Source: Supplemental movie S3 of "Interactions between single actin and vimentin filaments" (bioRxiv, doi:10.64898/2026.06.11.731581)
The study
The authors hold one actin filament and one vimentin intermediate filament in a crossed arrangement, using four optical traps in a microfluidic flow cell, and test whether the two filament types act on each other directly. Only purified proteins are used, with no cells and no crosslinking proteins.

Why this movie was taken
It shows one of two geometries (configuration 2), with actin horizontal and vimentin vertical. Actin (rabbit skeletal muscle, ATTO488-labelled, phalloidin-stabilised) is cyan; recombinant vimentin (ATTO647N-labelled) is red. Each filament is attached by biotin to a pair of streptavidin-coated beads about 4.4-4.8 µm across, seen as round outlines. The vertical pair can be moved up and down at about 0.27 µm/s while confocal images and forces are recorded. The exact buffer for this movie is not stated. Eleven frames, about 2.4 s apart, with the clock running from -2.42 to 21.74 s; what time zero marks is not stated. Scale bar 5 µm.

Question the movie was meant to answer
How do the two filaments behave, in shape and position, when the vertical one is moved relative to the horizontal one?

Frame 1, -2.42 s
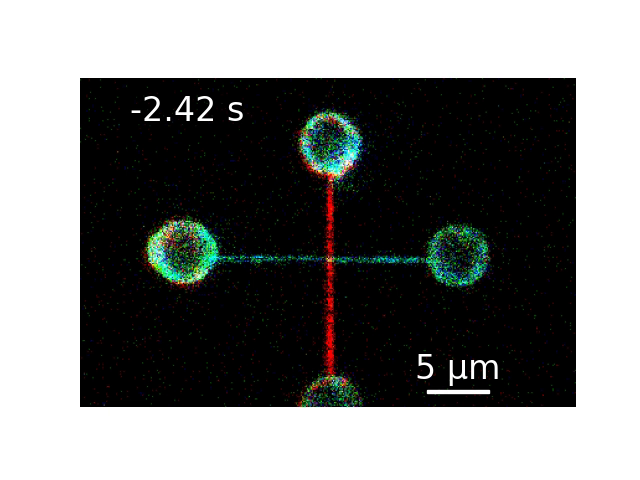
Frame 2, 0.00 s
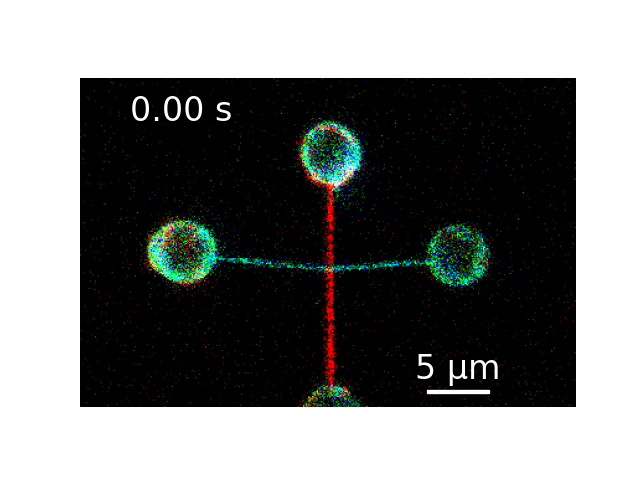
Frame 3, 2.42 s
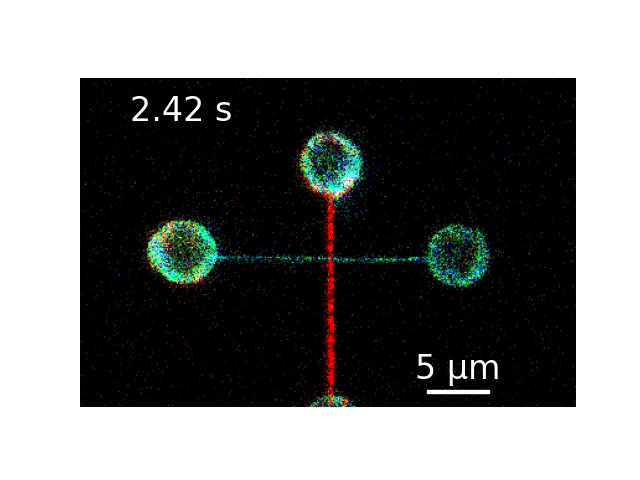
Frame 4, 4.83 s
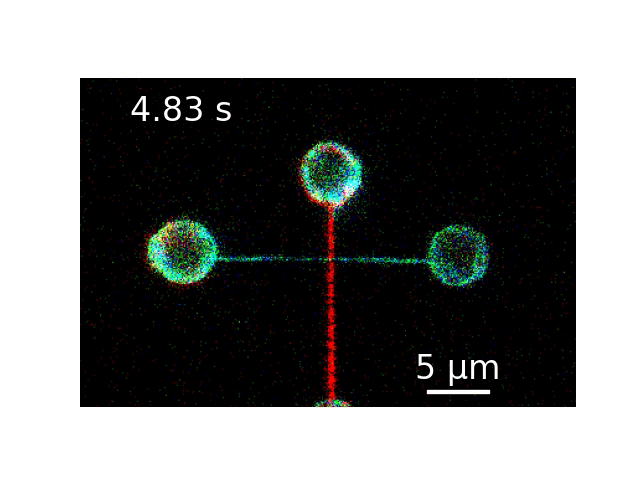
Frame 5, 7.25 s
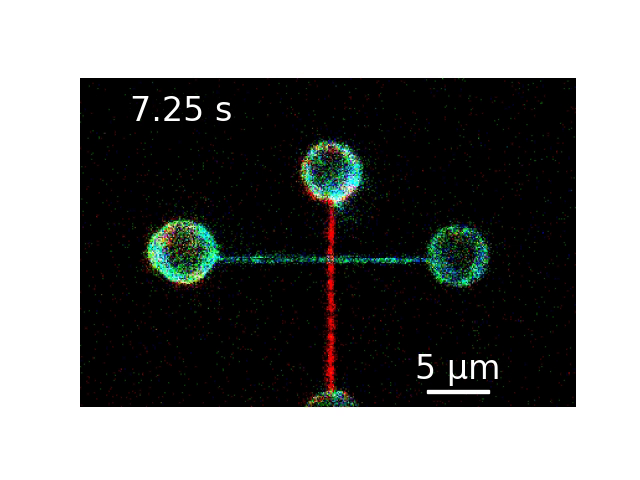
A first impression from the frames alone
Both load-bearing contacts use the same stretch of vimentin, which already sat on actin in the first frame. Frames: measured as a fraction of the vimentin bead span, the crossing is at about 0.44 at -2.42 and 0.00 s and again at about 0.43-0.44 from 14.49 to 21.74 s, the only times actin is bent or could be bound. Vimentin above this point (fractions from about 0.43 to 0.32) slid past twice with no visible pull. At 12.08 s the patch was still about 0.35 µm short, and actin caught on about when it should have arrived. Known: interactions spread evenly along both filaments should not favour one site. Inference: a local sticky spot, such as a defect, a partly unfolded segment, an adhering actin fragment, or streptavidin bridging biotins. Only about 2 µm of vimentin on one side of the site was sampled, so two catches at one place could still be chance.

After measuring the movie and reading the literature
Actin caught the same vimentin spot twice
In the one filament pair where this can be measured, actin let go of vimentin, vimentin slid about 2 µm past it and came back, and actin caught again within about 0.06 µm of the same point (2 of 2 contacts), hinting at, but not proving, a special spot on that vimentin filament.

First, what is missing. This rests on two contacts in one filament pair, noticed afterwards. Repeated cycles, vimentin beyond the site, a free-biotin control and height information are not available, and the other two movies cannot test it because vimentin is stationary in them.

Vimentin, held vertically, was moved down and then up across a horizontal actin filament. Actin was bent down at 0 s, straight from 2.42 to 12.08 s, bent up from 14.49 s, and broken on the right at 21.74 s. Did both loaded contacts use the same point on vimentin?

They did (2 of 2), to within about 0.06 µm. Simple distance from the upper bead suggests 0.52 µm apart, but the image is scanned row by row while the beads move, stretching the pair going down and shortening it going up (262 and 248 px). As a fraction of bead spacing, contacts lie at 0.437 going down and 0.433-0.436 going up. The speckled vimentin label, a ruler that travels with the filament, puts them 0.024 µm apart; another line fit, about 0.06 µm. After actin broke, the crossing sits about 0.1 µm higher. Between contacts about 2 µm of vimentin slid past straight actin. The first contact already existed in the first frame, so its formation was not seen.

Evenly spread catches would agree this well in about 2-9% of cases. The best reading is a discrete feature on this filament, about 55%. Chance is about 25%. A tilt that lets the filaments touch only beyond a certain point is about 15%; the unbound stretch lies all on one side, which fits it. Nothing marks the site: no cyan above background, in a test that finds the actin crossing clearly, and ordinary red. That argues against a visible actin fragment. Biotin on both filaments leaves streptavidin bridging open, so an intrinsic vimentin property is only about 20% likely.

The other movies, one filament pair, gave contacts about 1.9 µm apart on actin, so actin-side position did not repeat there.

The paper shows these frames as two interactions (Figure 2a(iii)) and notes repeated cycles. None of its figures or text that I read gives contact positions, and heterogeneity is proposed only for actin. The nearest paper opened, on vimentin and microtubules, uses one probability per subunit pair. If such a feature were common, repeated events from one pair would not be independent; whether it is common is untested.

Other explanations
1. Chance with evenly spread sites (about 25%). For: only two contacts; most configuration 2 strokes (81.4%) have no contact, so catches are few. Against: P = 0.02-0.09.
2. Tilt or height mismatch (about 15%): the filaments meet only beyond a certain vimentin position. For: the unbound stretch lies all on one side of the site, heights are set by adjustment to one focal plane, and actin is dimmer in frames 3, 4, 6 and 7 than in the loaded frames 9 and 10. Against: frame 5 actin is bright yet unbound, and slack actin should wander in z (inference). No z data, so not excluded.
3. Purely steric bump (about 10%, inside the 55%): pushes actin down, actin slips over, then is pushed up. Against, weakly: frame 11.
4. Tether that never let go (about 2%). Against: actin straight in frames 3-7 with up to about 2.3 µm between crossing and site.
5. Measurement artefact (about 3%). Skew is real but hides the match instead of creating it; two rulers and two line fits agree.
6. A spot on actin alone cannot set the vimentin coordinate; the actin contact point is fixed by geometry here.

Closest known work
Nearest opened paper: PMC8213705, crossed vimentin and microtubule in the same kind of four-trap assay. Same: direct contacts, rupture, rare binding (about 0.01 per s). Differs: microtubule instead of actin; it expresses binding as one probability per pair of vimentin unit-length filament and tubulin dimer, treating sites as equivalent; no map of repeat positions in the passages read. Left as new: one measured return to the same vimentin point (n = 1 pair).
PMC3972185 (abstract only): attraction between intermediate filaments in bulk. PMC11189308 and PMC2930322 (abstracts only): vimentin structure. The group's Schepers 2021 paper was not found by search and not read.

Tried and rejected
Raw bead-to-crossing distance gave a 0.52 µm mismatch; traced to raster skew and replaced by span fraction and label texture.
First cyan test failed its own positive control, because flank subtraction removed horizontal actin; redone without it, and the actin crossing is found at 17 to 76 SD in every frame, while the site is empty in frames 3-6. The frame 7 site signal is the approaching actin crossing, which overlaps the window.
'Caught on when it should have arrived' is not separate evidence: with flat actin and constant speed it restates the equal fractions.
Repeat on actin in S1/S2: contacts about 1.9 µm apart.
A tracking run stopped at S2 frame 11, and its bar detection caught the frame edge; scale re-measured in a check.

